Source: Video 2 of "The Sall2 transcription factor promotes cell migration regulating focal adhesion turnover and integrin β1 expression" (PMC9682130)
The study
The authors compare mouse embryonic fibroblasts, immortalized with SV40 large T antigen, from Sall2 wild-type (Sall2+/+) and Sall2 knockout (Sall2-/-) embryos, to test whether Sall2 affects cell migration and adhesion.

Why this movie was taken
It is one of two time-lapse movies of the in vitro wound healing assay. Cells on fibronectin-coated plastic were serum-starved overnight and a cell-free gap was scratched with a pipette tip. The file does not state the genotype; from the usual order of the figures it is probably Sall2-/-, but this is unsure. Single panel, transmitted light (phase contrast), no fluorescent marker, IncuCyte S3 system. One image every 30 min, clock printed from 0 h to 19 h 30 min. Printed field 4.34 x 3.25 mm; scale bar 1 mm. Orange lines run along the wound edges and around small spots in the gap in the first frame; the paper does not explain them.

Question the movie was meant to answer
How do the cells at the wound edges behave after scratching, and how does the cell-free area change over time?

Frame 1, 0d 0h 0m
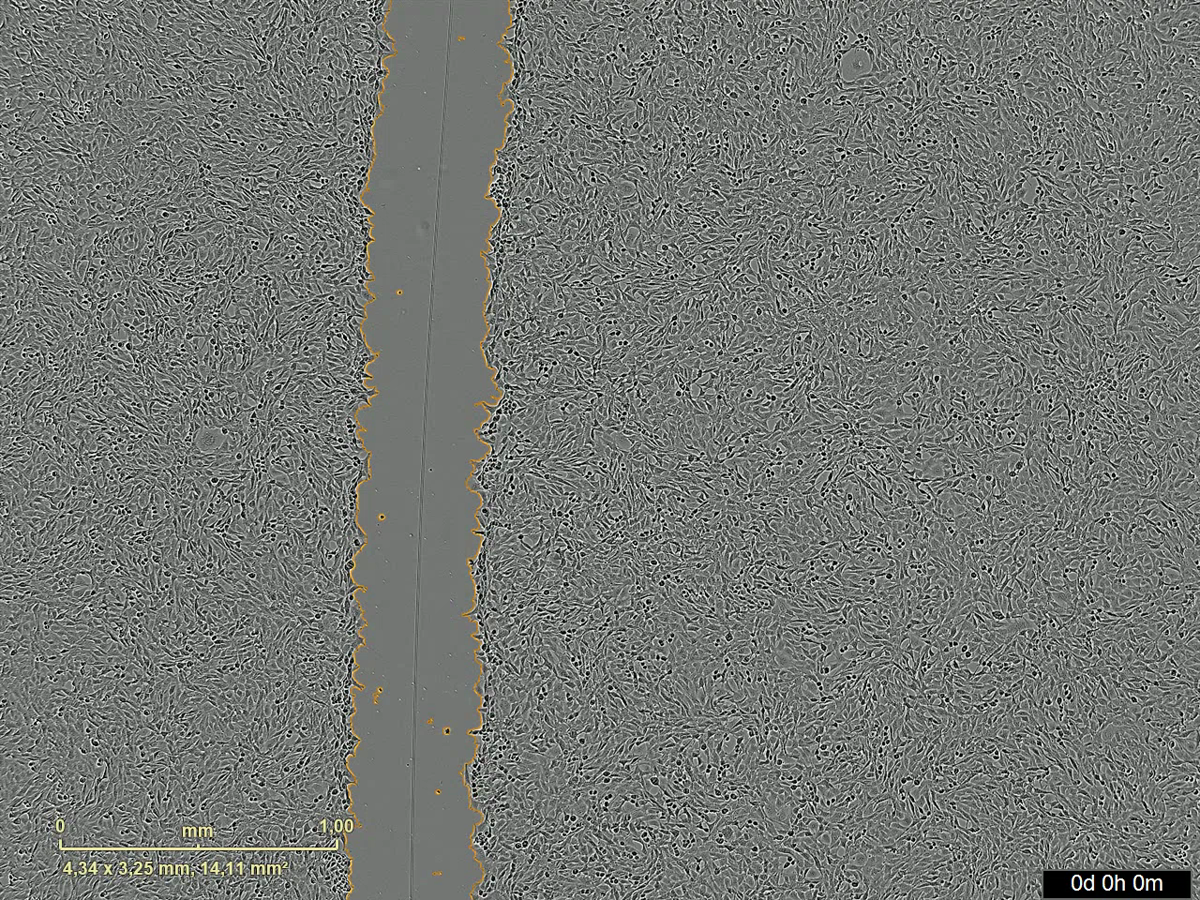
These mouse embryonic fibroblasts are a confluent sheet that has just lost a strip of cells, and those along the cut have not yet begun to move in. Behind both edges they are spindle-shaped, packed into locally parallel patches that point in many directions, as crowded fibroblasts usually do. The gap is about 0.45 mm wide and almost empty apart from a few small round bodies, probably loose cells or debris. Many edge cells are rounded or bunched together, probably pushed back or partly detached by the tip, and few have broad protrusions into the open space. The thin line along the gap is probably a score in the plastic, which may have removed some fibronectin there.

In other work, fibroblasts freed from neighbours on one side extend actin-driven lamellipodia, grip fibronectin through integrins, pull forward by actomyosin contraction and release their rear adhesions. Unlike epithelial cells, they hold together weakly and often advance as individuals. The assay asks whether Sall2 alters this cycle of adhesion and migration; this culture's genotype is uncertain. Overnight serum starvation should limit division, but large T antigen can drive cycling without serum, so proliferation may still contribute to closure.

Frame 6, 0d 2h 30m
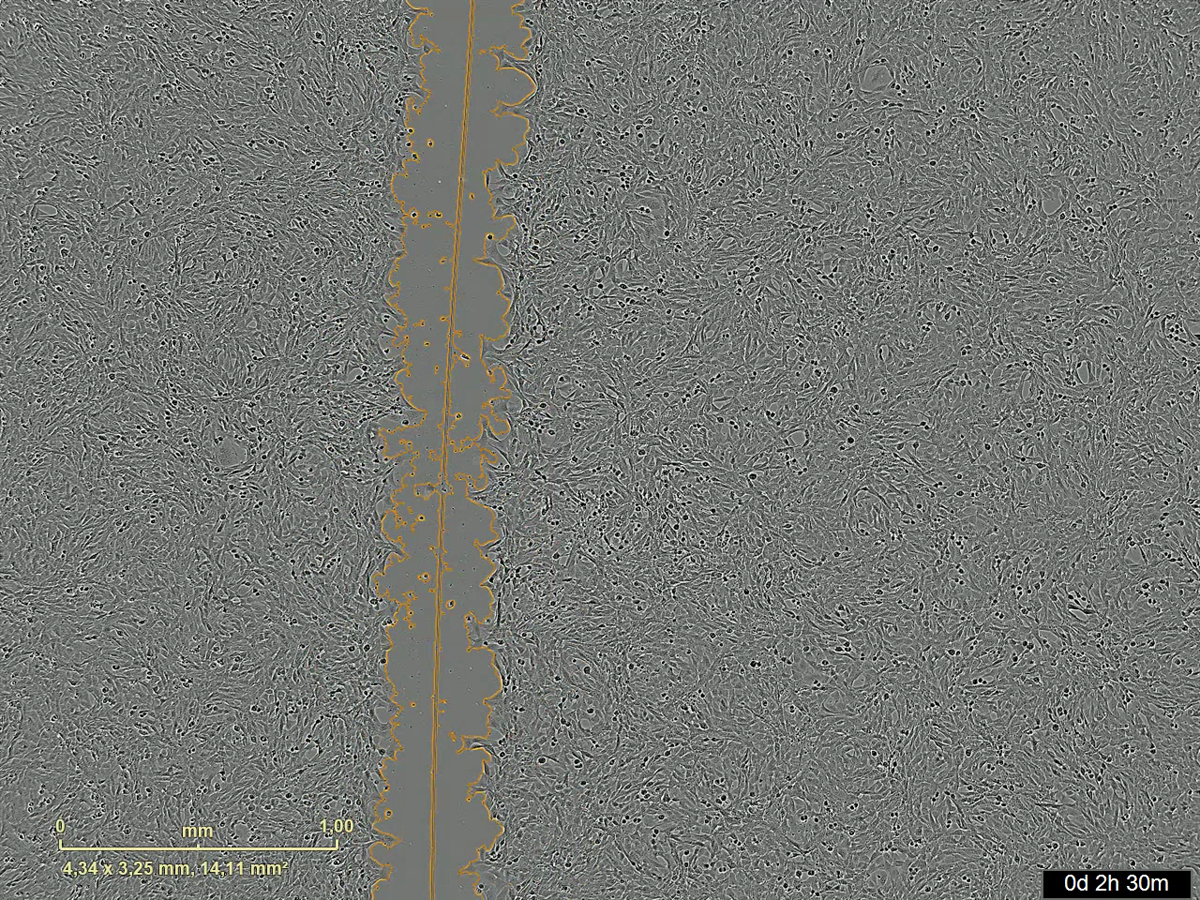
The edge fibroblasts have begun to move in from both sides, after a lag of about an hour in which the edges roughened but barely advanced. Measured against the score in the plastic, because the whole field drifts, each edge has gained roughly 30-40 µm, and the gap has narrowed from about 0.45 to 0.38 mm. The lag probably covers respreading of the bunched cells and polarization toward the free side; the crowded rim has since loosened.

The front has become scalloped: single cells or small groups reach out as pointed tongues, with bays between them. This uneven advance fits weakly coupled fibroblasts pulling on fibronectin individually. At this speed, spreading and crawling explain the closure better than division.

More small bodies now lie in the gap, some clustered mid-wound. They are probably debris or loose cells that settled, perhaps with bits of thin protrusion; the outlines, which now also trace the score, may exaggerate them.

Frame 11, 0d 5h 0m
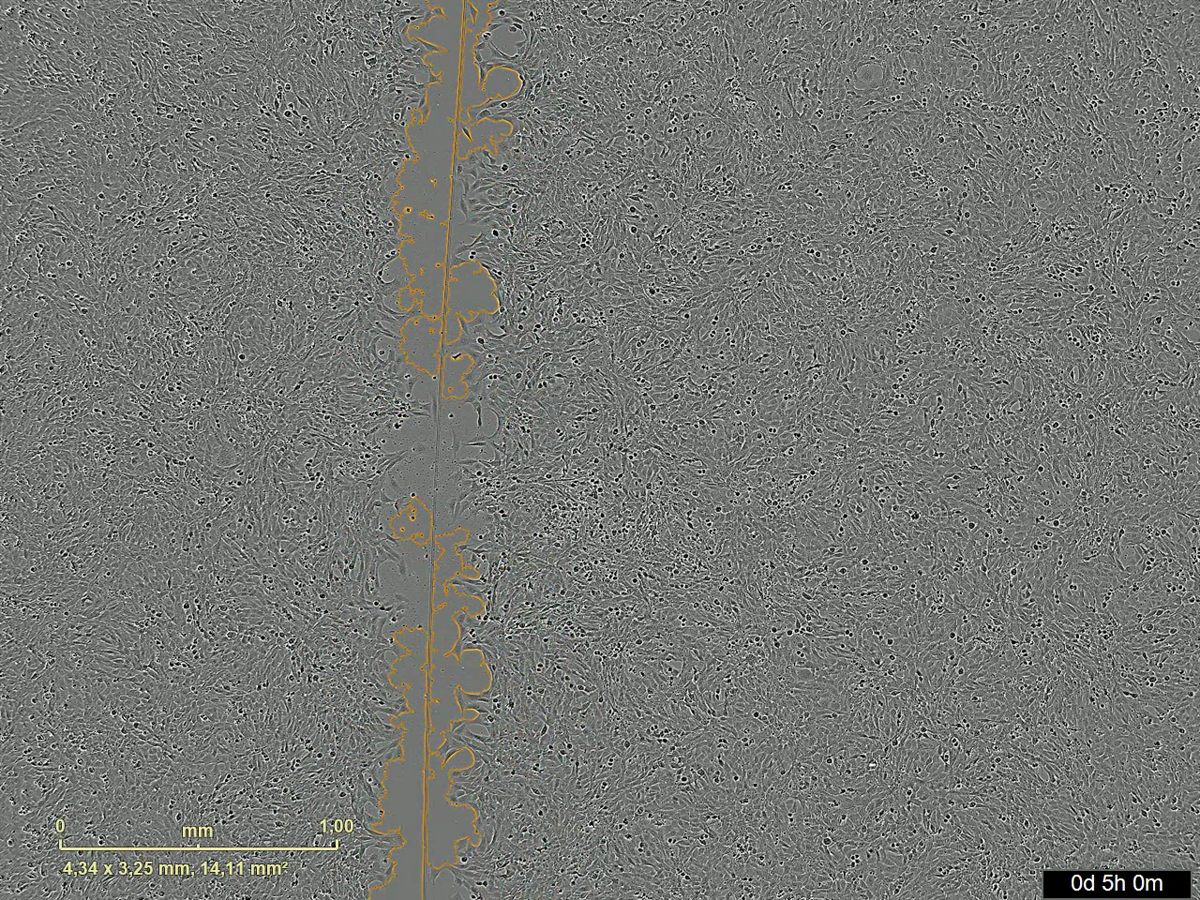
The edge fibroblasts are now migrating steadily from both sides, and the front is breaking up into individuals. Long, spindle-shaped cells point across the wound, with open substrate between them. Measured from the score, each front has gained about 60 µm on average since 2 h 30 min, roughly 25 µm per hour. The right is the more uneven: leading cells approach the score while some bays have hardly advanced.

Mid-wound, a few scouts from both sides have entered the gap, yet about half of its original width is still bare there. The outlines vanish in that stretch from about 4 h, so their loss is not closure. A fine stipple of small dots has been accumulating there on the bare plastic, about five times denser than at 2 h 30 min; it is probably settled debris or cell fragments, and the segmentation probably reads it as cover.

This pattern suggests that leaders polarize and crawl on fibronectin faster than followers fill in behind them, as expected with weak cell-cell coupling. Crowding behind the edge may help align them outward. Few cells clearly cross the score yet, so whether it impedes adhesion remains open.

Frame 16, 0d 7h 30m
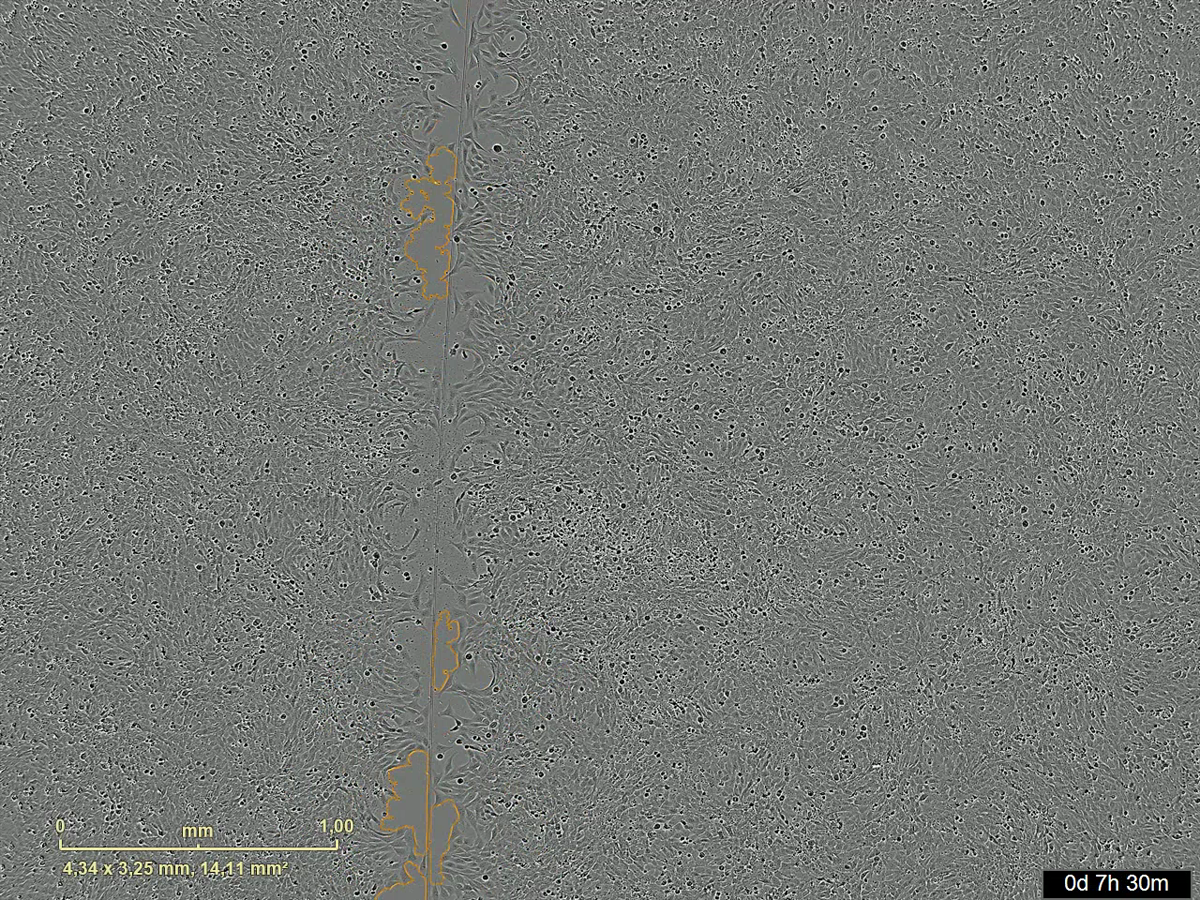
The fibroblasts keep migrating in from both sides at about 25 µm per hour per edge, and bare substrate, roughly a quarter of the original gap, is now mostly separate pockets. From the right, elongated cells advance in fan-shaped streams and in many places have reached the score, narrowing several deep bays. In the upper wound the left front has also gained about 60-70 µm, as much as the right, but it began this interval further back and so still leaves a pocket up to about 0.15 mm deep. Outward-pointing cells behind the leaders support directed crawling with followers joining them, rather than a few scouts alone.

Some arc-shaped cells still border rounded bays. They are probably stretched between separate adhesion sites and held taut by actomyosin, so such bays may fill as neighbours crawl in.

Only four outlined patches remain, but unoutlined stretches still have open ground, so the outlines overstate closure. Few cells clearly cross the score: a groove or lost fibronectin may slow them, or they have only just arrived. The many rounded cells in the sheet could be dividing, dying or loosely attached; this magnification cannot tell.

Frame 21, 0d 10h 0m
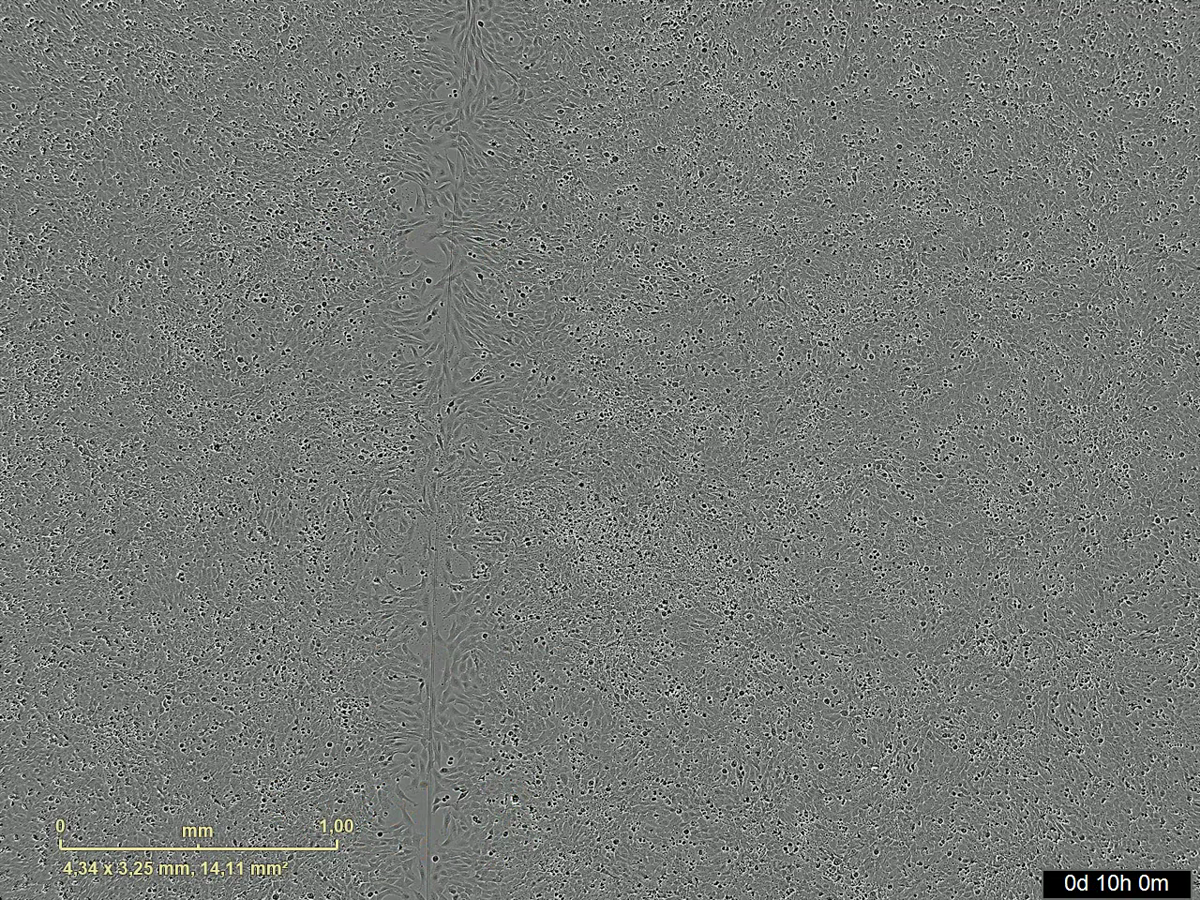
The fibroblasts from the two sides are now meeting, and the wound has become a thinly populated seam. In the upper wound the left front, which had stayed behind, sends elongated cells into the deep pocket, which shrinks to a small clearing bordered by curved cells. Several rounded bays have also been occupied, as expected if neighbours crawl in beneath or beside the taut arcs.

In much of the upper and middle wound, cells now cover the score and partly hide it, which weakens my idea that it blocks them. Some lie lengthwise along it, probably through contact guidance by the groove or by turning when they meet opposing cells; in other fibroblasts, such contact inhibits forward protrusion. Lower down the line is still exposed, with open ground beside it.

The last outline goes between 9 h 30 min and 10 h, but closure remains incomplete. Cells in the seam are sparser and look more spread than those in the sheet, so migration and spreading still explain most of the cover; a contribution from division cannot be excluded. The distant sheet is changing too: its spindles are fainter and small, round refractile profiles have become about a third more frequent since 7 h 30 min. They could reflect crowding, rounding or dying cells.

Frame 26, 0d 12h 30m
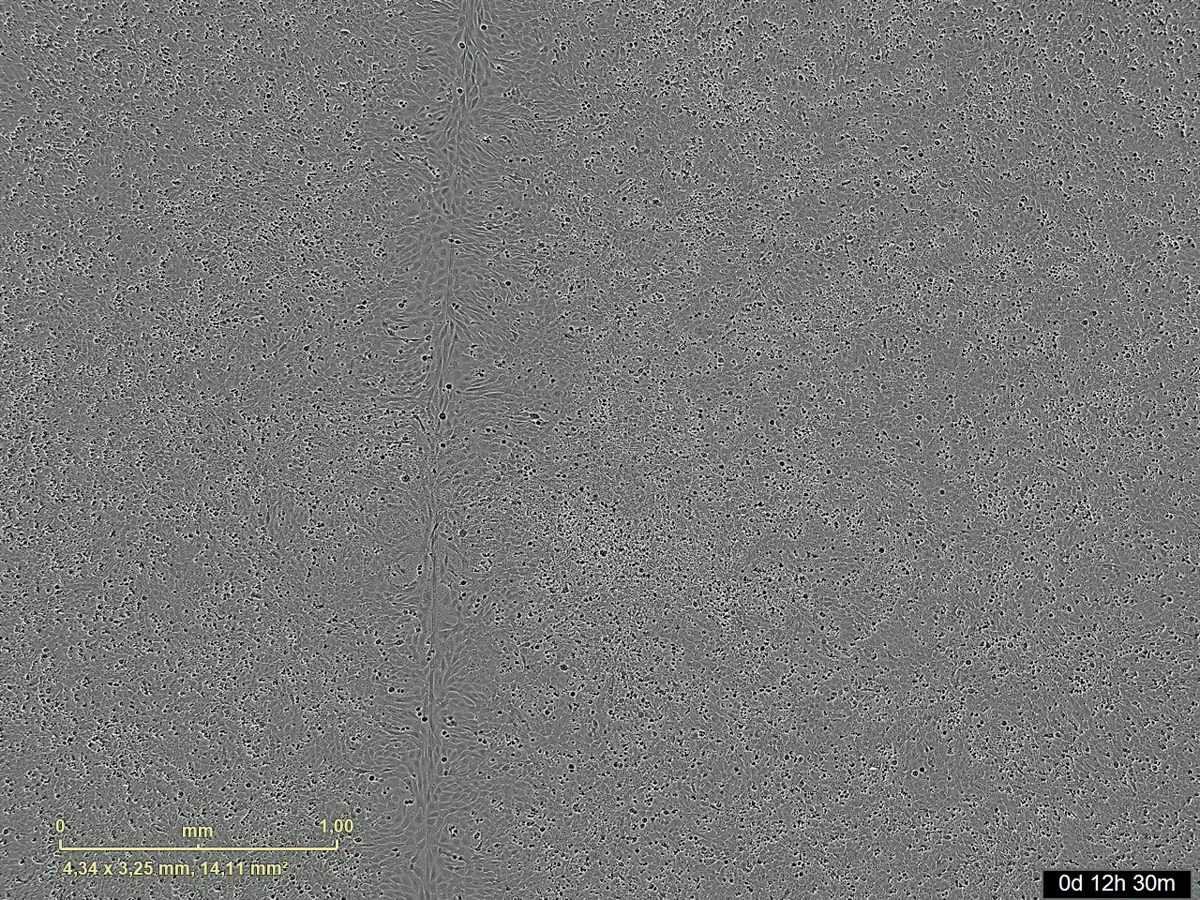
The fibroblasts have now joined across almost the whole wound, so the system is shifting from invading free space to filling in a thin bridge. Cells now occupy the last large upper clearing and most of the lower stretch that was open at 10 h. Only small smooth pockets remain, beside the score in the lower wound and next to a few curved cells higher up, either bare or covered by very flat cells.

Two orientations persist: flanking cells still point inward, while many at the midline lie along the score. This fits cells turning on meeting opposing neighbours, with groove guidance still possible. Cells now cover the score along much of its length, so at most it delayed them.

The seam remains sparser, with broader cells and less than a third as many small round profiles per area as the distant sheet, so cover has returned before density. Migration and spreading still explain this best. Far from the wound the sheet keeps changing: its spindles are hard to make out and round refractile profiles are still becoming more frequent, from about 330 to 390 per square millimetre since 10 h. Crowding by division, cells losing adhesion, or dying cells could each produce this, so the response is not confined to the former edges.

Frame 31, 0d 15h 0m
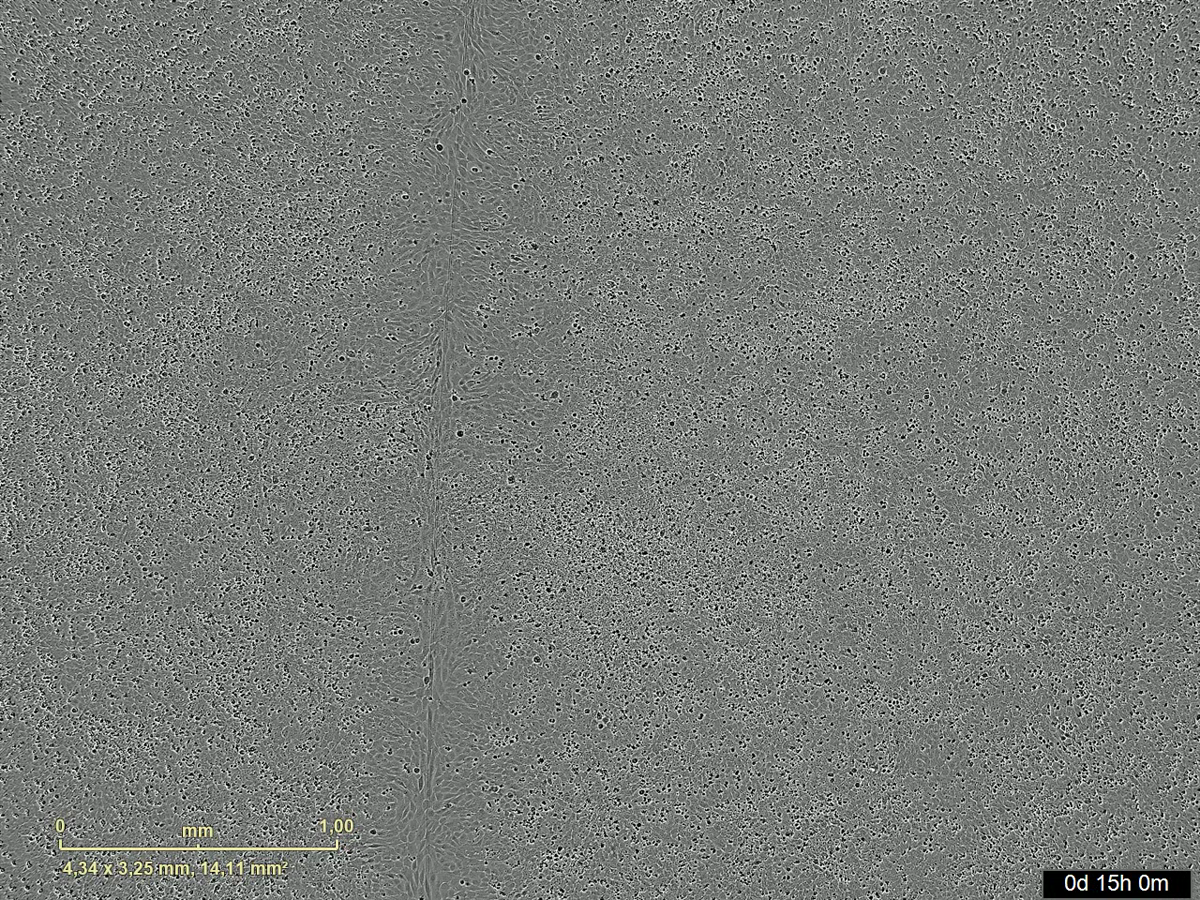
The fibroblasts are now consolidating a closed wound: little free edge remains to invade, and change within it has slowed to gradual packing of the bridge. The broad, well-separated cells in the upper seam have given way to narrower, closer ones, and the small smooth pockets beside the score in the lower wound are no longer distinct, although very flat cells and bare plastic are hard to tell apart here.

A thin band of cells lies along the midline, within about 50 µm of the score. It is clear in the middle and lower wound and weaker in the upper part, with flanking cells still slanting toward it. Opposing streams probably compress and turn one another there, while the groove may reinforce the alignment.

The former wound still stands out as a smoother strip with few small round profiles, about a quarter of the density in the distant sheet and no more than at 12 h 30 min. The sheet meanwhile gains them, rising by about a fifth, and their frequency increases with distance from the wound. Whatever drives this change therefore acts mainly in the long-crowded sheet rather than on the newly spread cells. Continued inward crawling probably supplies most of the filling, but as cover builds over hours, division becomes harder to exclude.

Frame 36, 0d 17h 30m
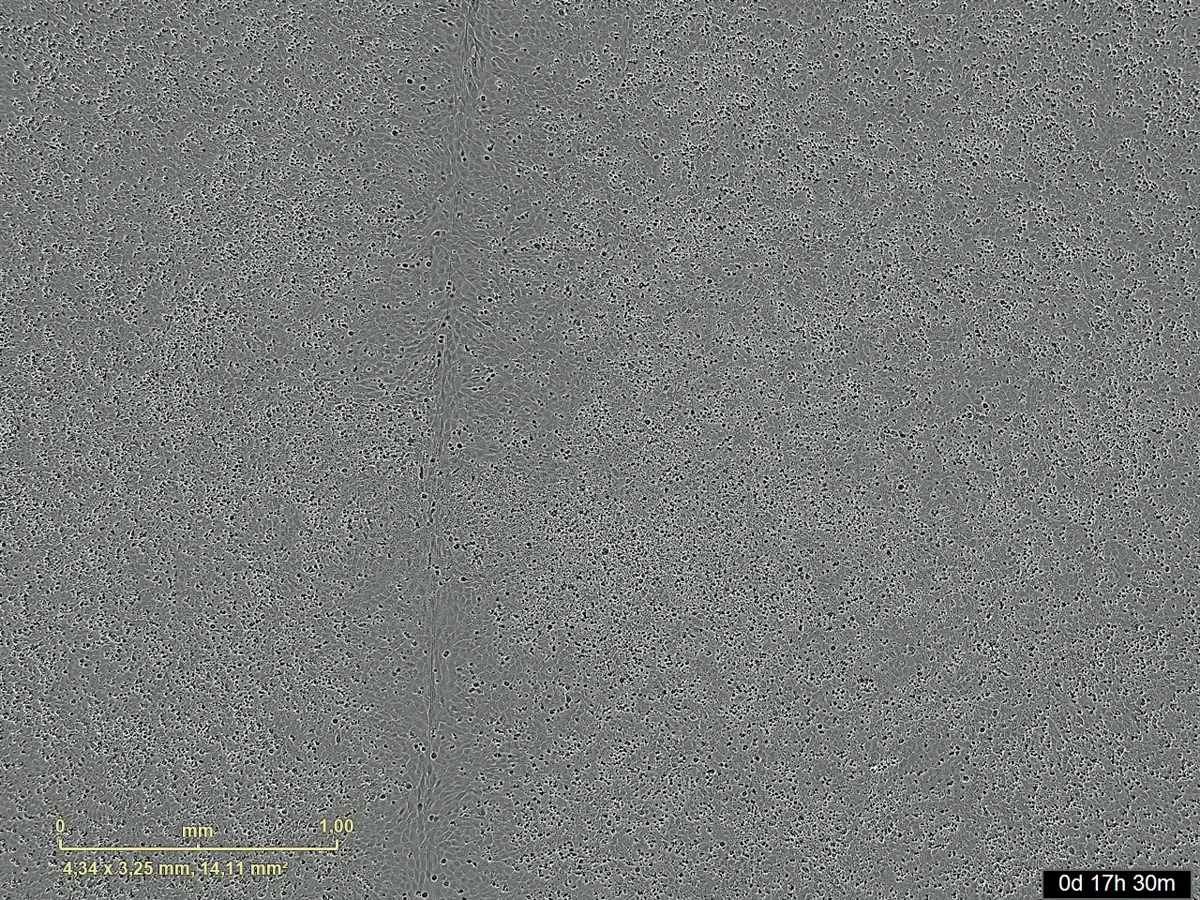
The fibroblasts are slowly turning the closed wound into ordinary crowded sheet, with no clear free edge left to drive invasion. The smooth strip marking the former wound is slightly narrower and more broken up. Small round profiles are now more frequent within it, about 160 per square millimetre against 115 at 15 h, although the strip remains much smoother than the sheet on either side.

These may be cells entering from the flanks, rounding up to divide, or losing adhesion as space tightens, or fragments of dying cells. Half-hourly images at this scale cannot separate these, so any late contribution from division is still unproven.

The lengthwise band at the midline persists, most clearly through the middle wound, while the inward slant of the flanking cells is weaker than at 15 h, though the round profiles partly hide it. The survival of the band after the gap has filled suggests that alignment, once set, is held by crowded neighbours, probably helped by the groove. The distant sheet also goes on gaining round profiles, from about 480 to 550 per square millimetre, so the strip is following the same course later and at lower density.

